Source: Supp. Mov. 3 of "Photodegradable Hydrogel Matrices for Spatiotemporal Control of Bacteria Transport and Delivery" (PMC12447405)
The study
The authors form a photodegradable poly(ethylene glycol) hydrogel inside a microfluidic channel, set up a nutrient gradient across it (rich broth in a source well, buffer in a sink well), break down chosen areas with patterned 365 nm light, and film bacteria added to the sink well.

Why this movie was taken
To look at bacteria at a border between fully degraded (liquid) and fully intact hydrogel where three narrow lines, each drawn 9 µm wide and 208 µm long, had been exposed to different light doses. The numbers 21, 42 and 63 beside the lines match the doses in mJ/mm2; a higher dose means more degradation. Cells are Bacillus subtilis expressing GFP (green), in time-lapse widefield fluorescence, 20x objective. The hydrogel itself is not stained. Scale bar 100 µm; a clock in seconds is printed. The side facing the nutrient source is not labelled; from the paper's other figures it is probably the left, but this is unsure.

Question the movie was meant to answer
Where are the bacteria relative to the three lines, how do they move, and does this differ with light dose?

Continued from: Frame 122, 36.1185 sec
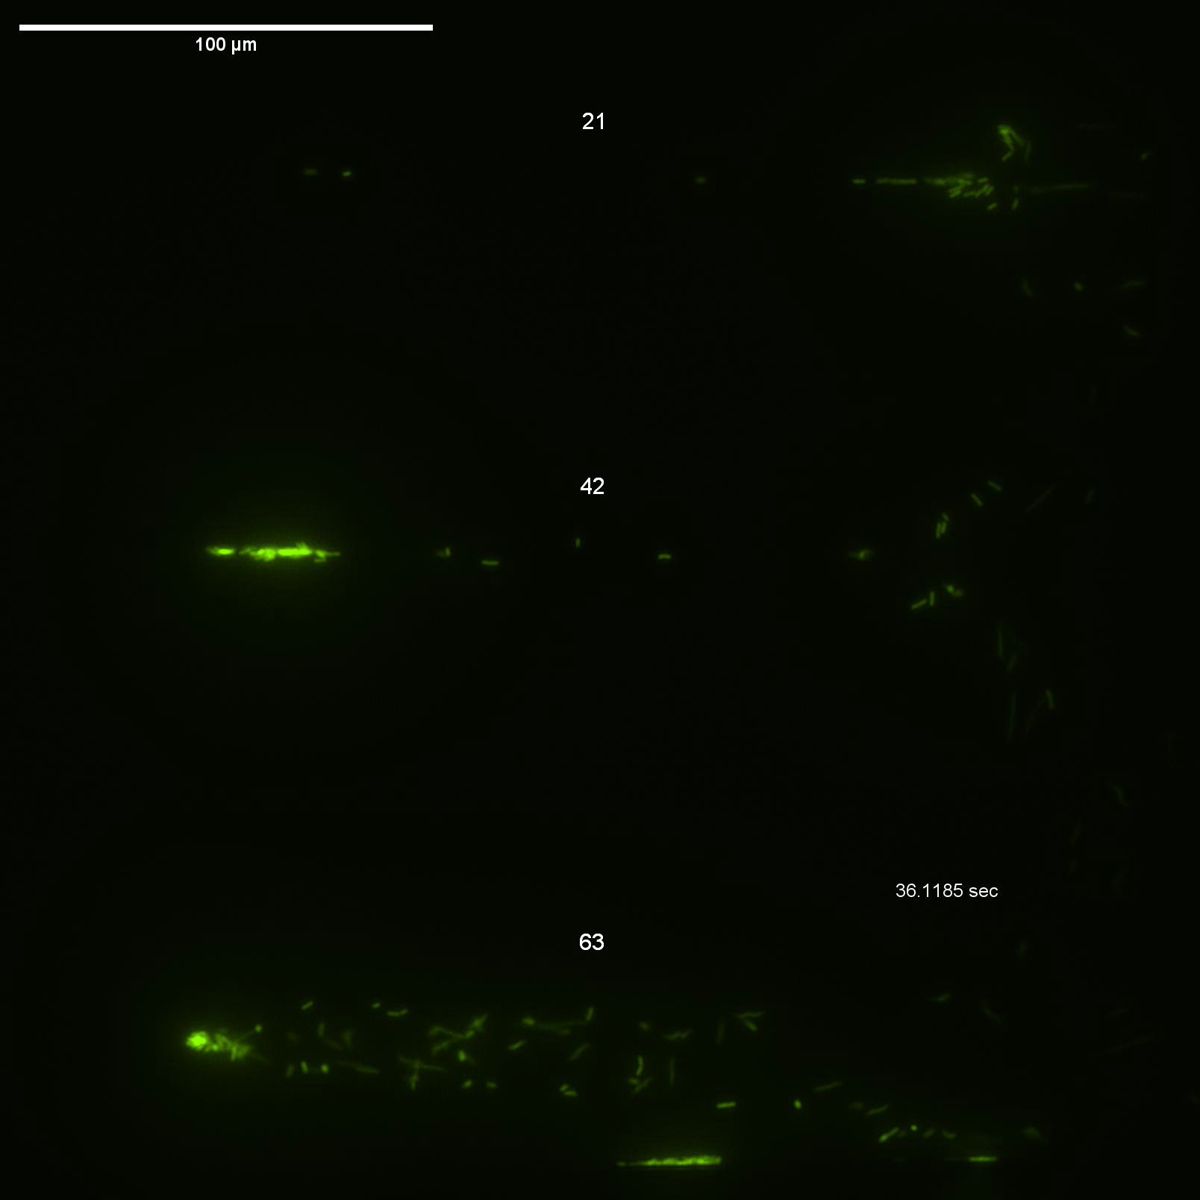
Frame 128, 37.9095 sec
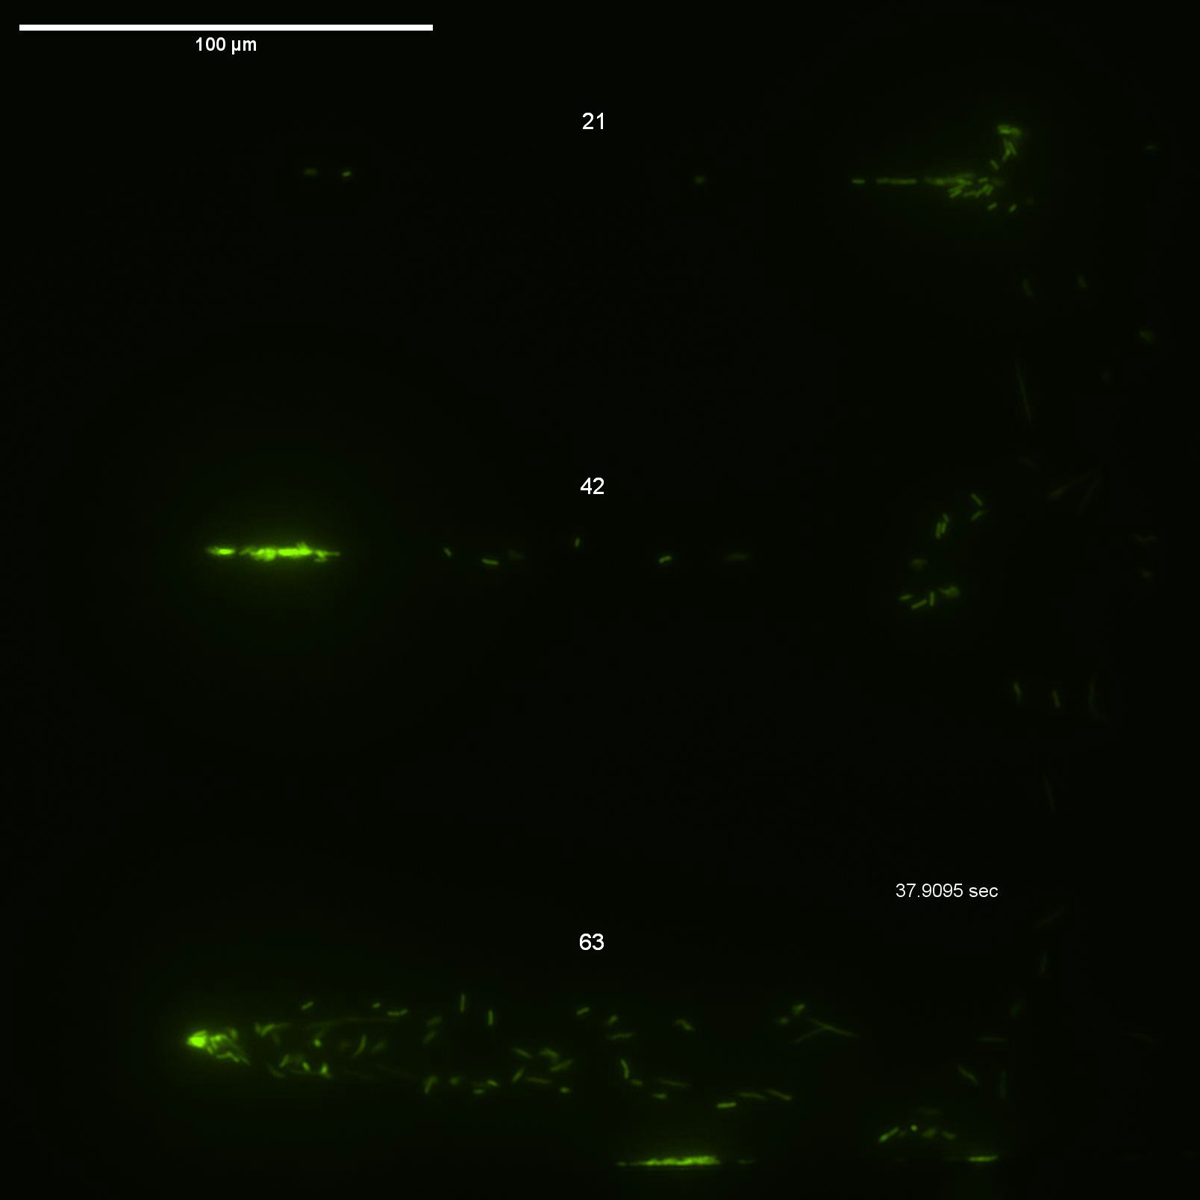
At 63, the inward shift now reaches the inner end, and fast, streaked swimmers crowd behind the tip cluster in two bands that converge on it, as they did at 26.9 s. The return of this pattern strengthens the case for firmer flanks steering cells inward, though the middle zone remains populated and rods still visit the outer part. Two rods stand end-on to the upper flank from about 37.0 s and stay for nearly a second. They are probably pushing into intact network, a step that could precede capture. The outer upper-flank rod again changes tilt in place, which supports one gripped end, and the rod lodged near 27 s has held about 10 s.

At 42, a cell near the mouth swims inward about 30 µm in 1.8 s through the open outer track. Deeper in, the rod that had stopped beside a stationary cell probably resumes outward travel and pauses almost 20 µm away, while the stationary cell stays. The inner group neither gains nor loses visibly.

At 21, the inner file and deep cells stay held; the swimmers streaking outside its mouth have gone.

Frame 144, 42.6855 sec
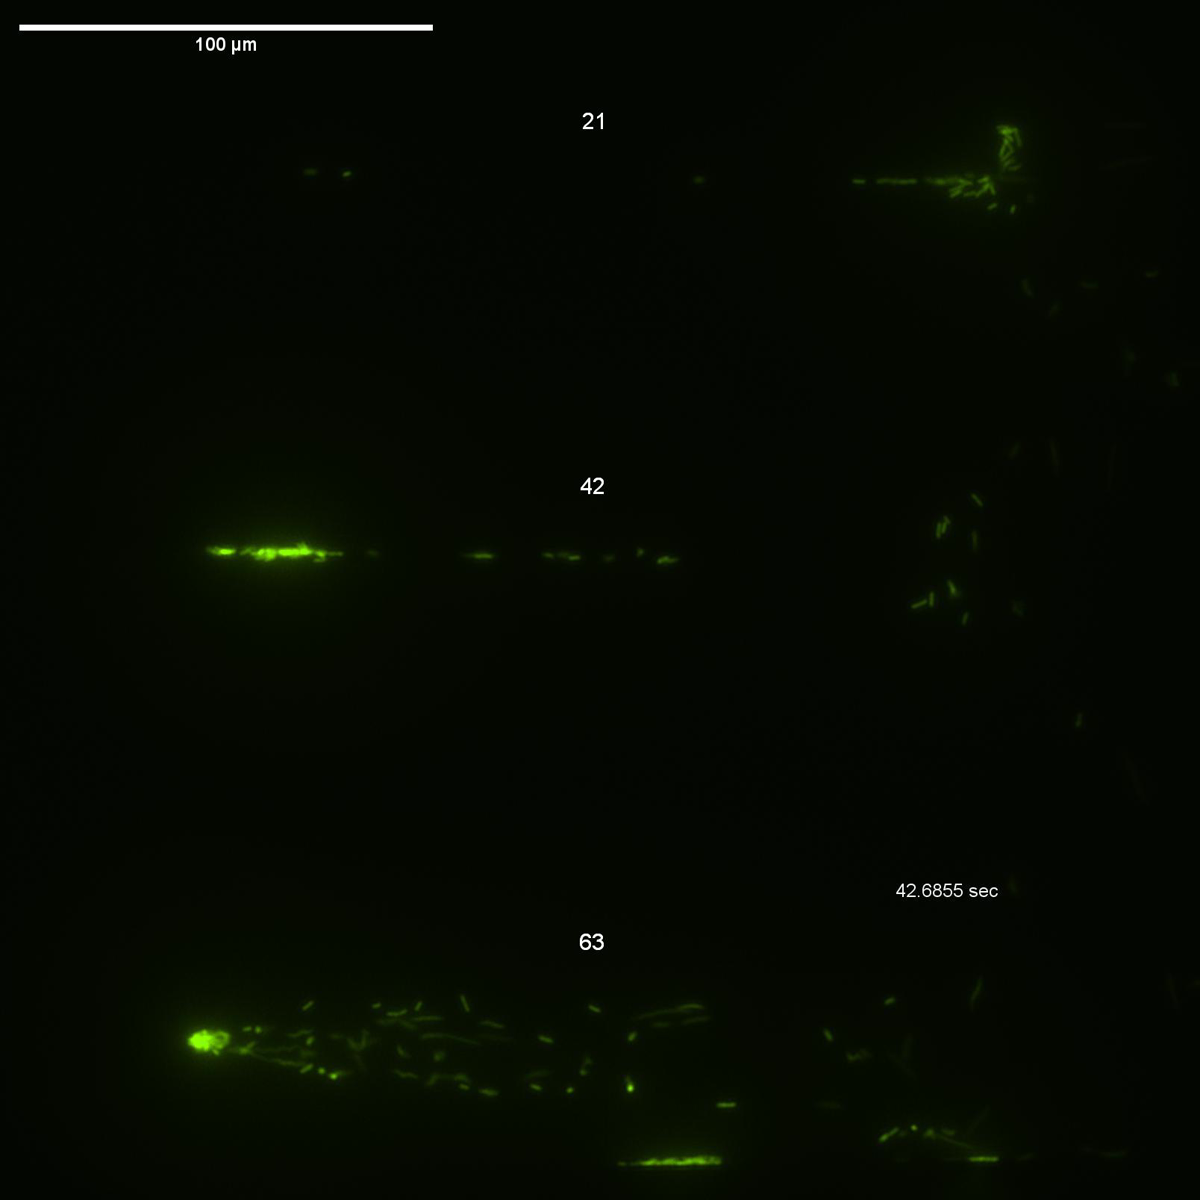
At 42, the track now takes in a run of cells from the mouth, probably three, instead of balanced two-way traffic. One swimmer ahead of them reaches the long-held mid-track rod by 38.8 s and is past it within about a second. The later ones swim inward at roughly 18-30 µm/s, and by 42.7 s the middle holds more cells than before, in loose pairs. Two rods ahead close together by 40.3 s and stall. The inner group's outer end does not advance; instead a faint rod leaves it at about 42 s and moves slowly outward.

At 63, one of the two end-on rods stays on the upper flank, now nearly 6 s, while its neighbour has gone by about 40 s. Pushing into the wall thus probably leads to capture only sometimes. The outer upper-flank rod again becomes a point, then a rod, and a lower-flank rod also stays fixed, so both edges grip. The tip cluster rounds up again.

At 21, the inner file and deep cells stay held, but more rods crowd the border corner and the wedge of cells at the mouth has thickened since about 30 s. Cells collect at this entrance without pushing the file inward.

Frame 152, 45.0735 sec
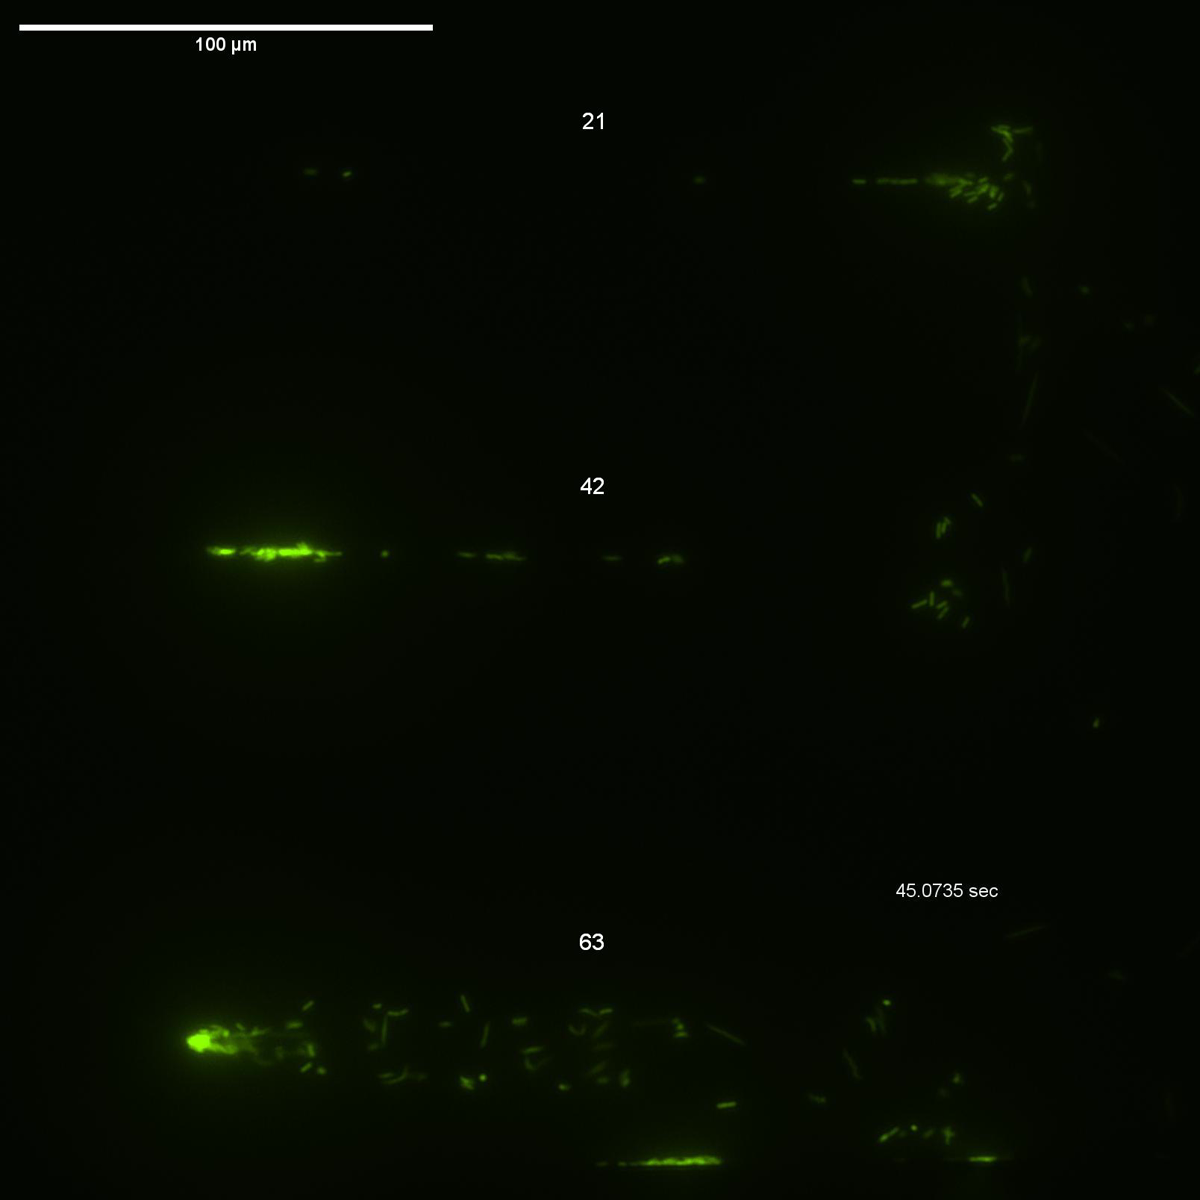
At 63, a gripped cell acts as a snag for others. The outer upper-flank rod that has kept its place all along stands nearly alone until about 44 s, then several swimmers gather around it. The more inward end-on rod has held about 8 s. Meanwhile more rods string out behind the tip cluster, extending its outer edge, but its bright core stays as large as before, so arrivals add to it here without loosening it.

At 42, one new arrival completes the trip. A fast swimmer passes the faint cell behind the inner group and reaches the group's outer end by about 44 s, at roughly 24 µm/s, although the group does not lengthen measurably. The others advance in stages: the stalled pair shifts inward about 15 µm toward the next rod, while another cell closes up to the mid-track rod. The faint cell moves out only a few µm and becomes a point, probably tilting on end.

A cell slips out of the inner end of the jammed file below 63 and stops about 5 µm beyond it at 44.2 s, so that end is not sealed.

At 21, inner cells stay held while the wedge at the mouth keeps filling.

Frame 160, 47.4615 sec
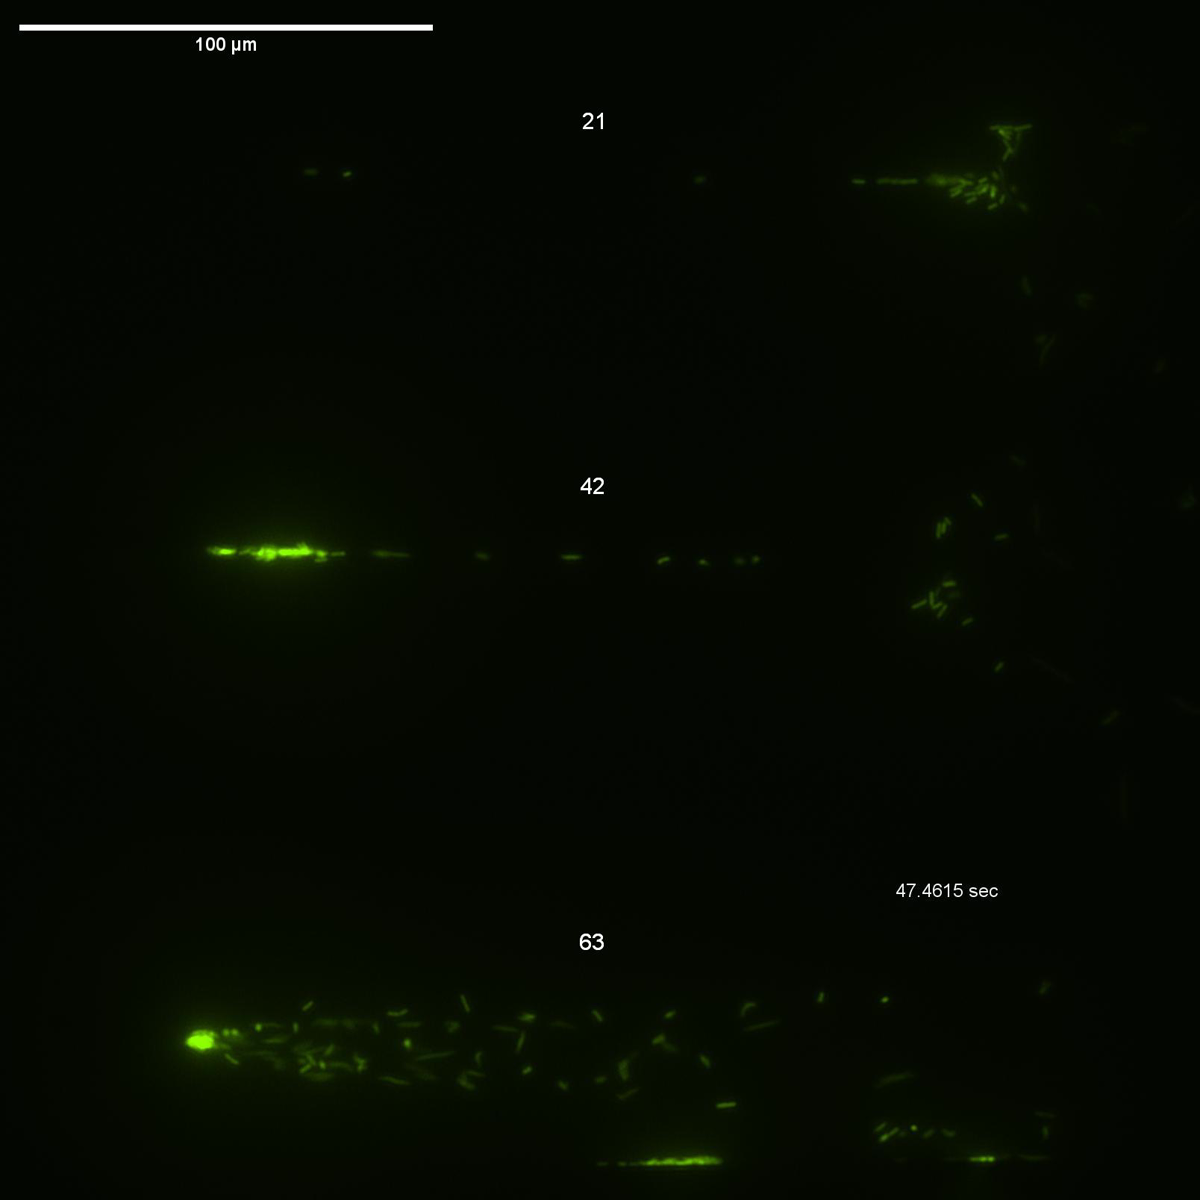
At 42, the inward run splits in both directions. Two cells from the loose file swim inward about 23 µm and close up on the faint cell behind the inner group by 47.5 s, one barely moves, and another travels outward about 16 µm. A rod lying just inside the long-held mid-track rod moves out to meet it by about 46 s. Two or three cells then string out beyond that rod toward the mouth, while the held rod stays. The group's edge hardly changes.

At 63, swimmers refill the inner end, passing mostly along the lower flank around 46.5 s before spreading across the zone, while the fan at the tip contracts to a compact core. The swimmers around the outer upper-flank rod disperse by about 46.3 s, leaving it in place. The rod lodged near 27 s beside the second held rod comes free at about 46.5 s, after some 19 s, so grip can end as well as begin, and a snag detains its visitors only briefly.

At 21, the inner file and deep cells stay held.

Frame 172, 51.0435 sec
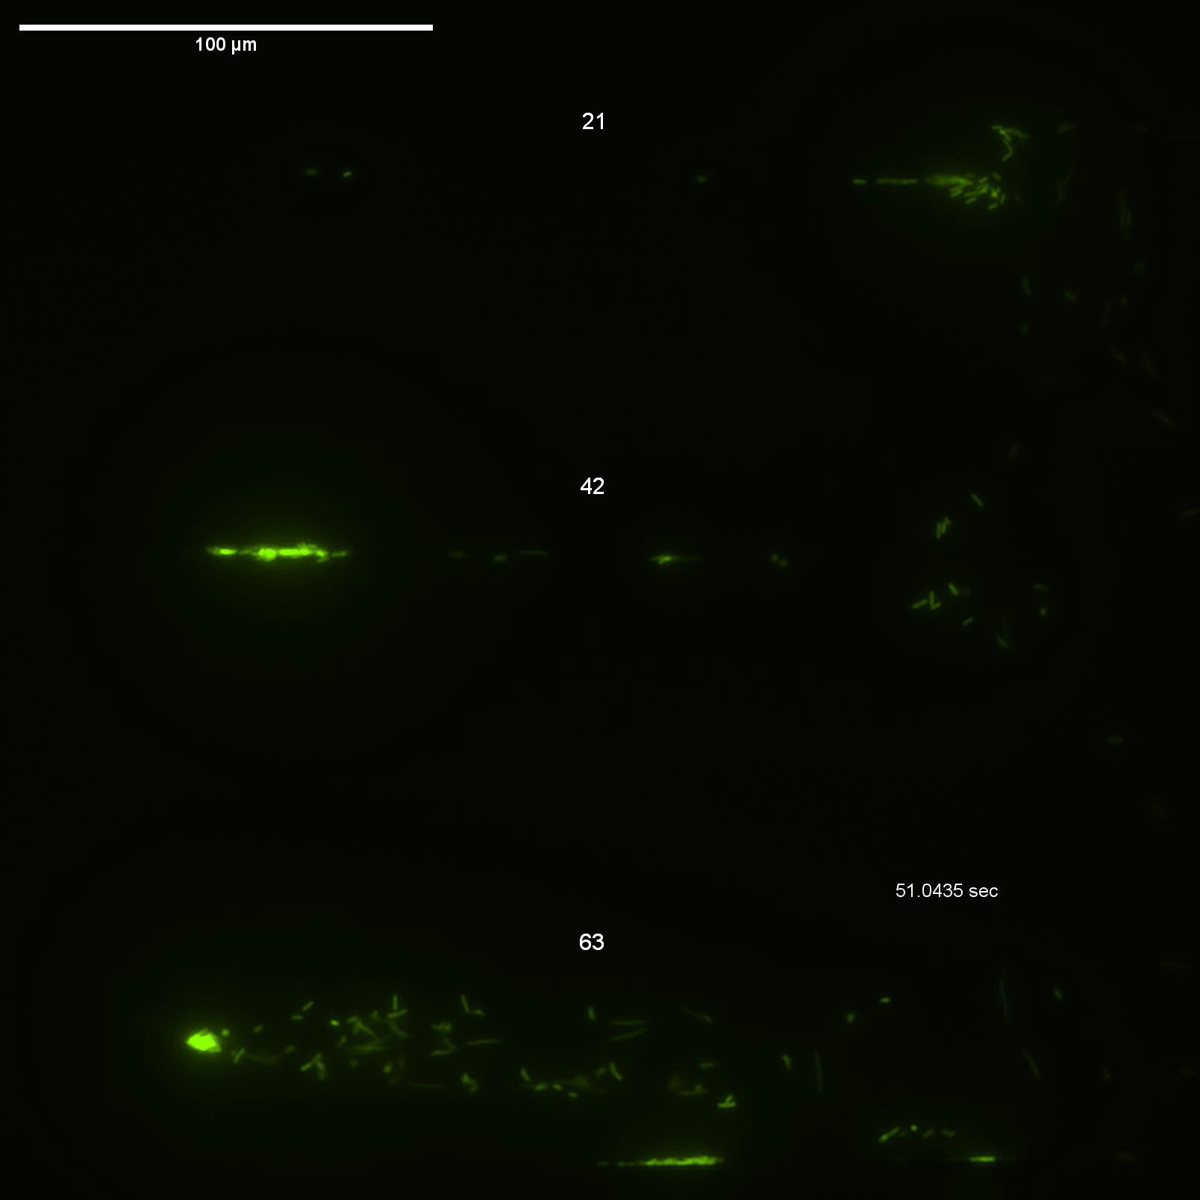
At 42, the inner group gains again while another cell leaves its neighbourhood. At least one of the cells that closed up behind it joins the outer end by about 48.7 s, lengthening it by less than 1 µm, so it packs in beside the others. A faint rod swims the other way, moving steadily about 18 µm toward the mouth over 3.3 s, only about 5 µm/s, probably because network drags on it. The next cell barely shifts. In contrast, a fast swimmer appears to run inward about 75 µm in 2.7 s, past the held mid-track rod, which gains another, slower cell by about 50.5 s; speed therefore differs from cell to cell in one track.

At 63, a stream along the lower flank nears the tip around 49 s. Most swimmers then regather mid-zone near the upper flank, while others line up along the lower flank farther out. The two innermost upper-flank captives stay. A fixed rod just above the jammed file gains a partner by about 50 s, another snag.

At 21, many more swimmers arrive in the liquid outside and the wedge at the mouth thickens, yet the inner file and deep cells stay held. Entry there is therefore probably limited by the network's resistance, not by a shortage of cells.

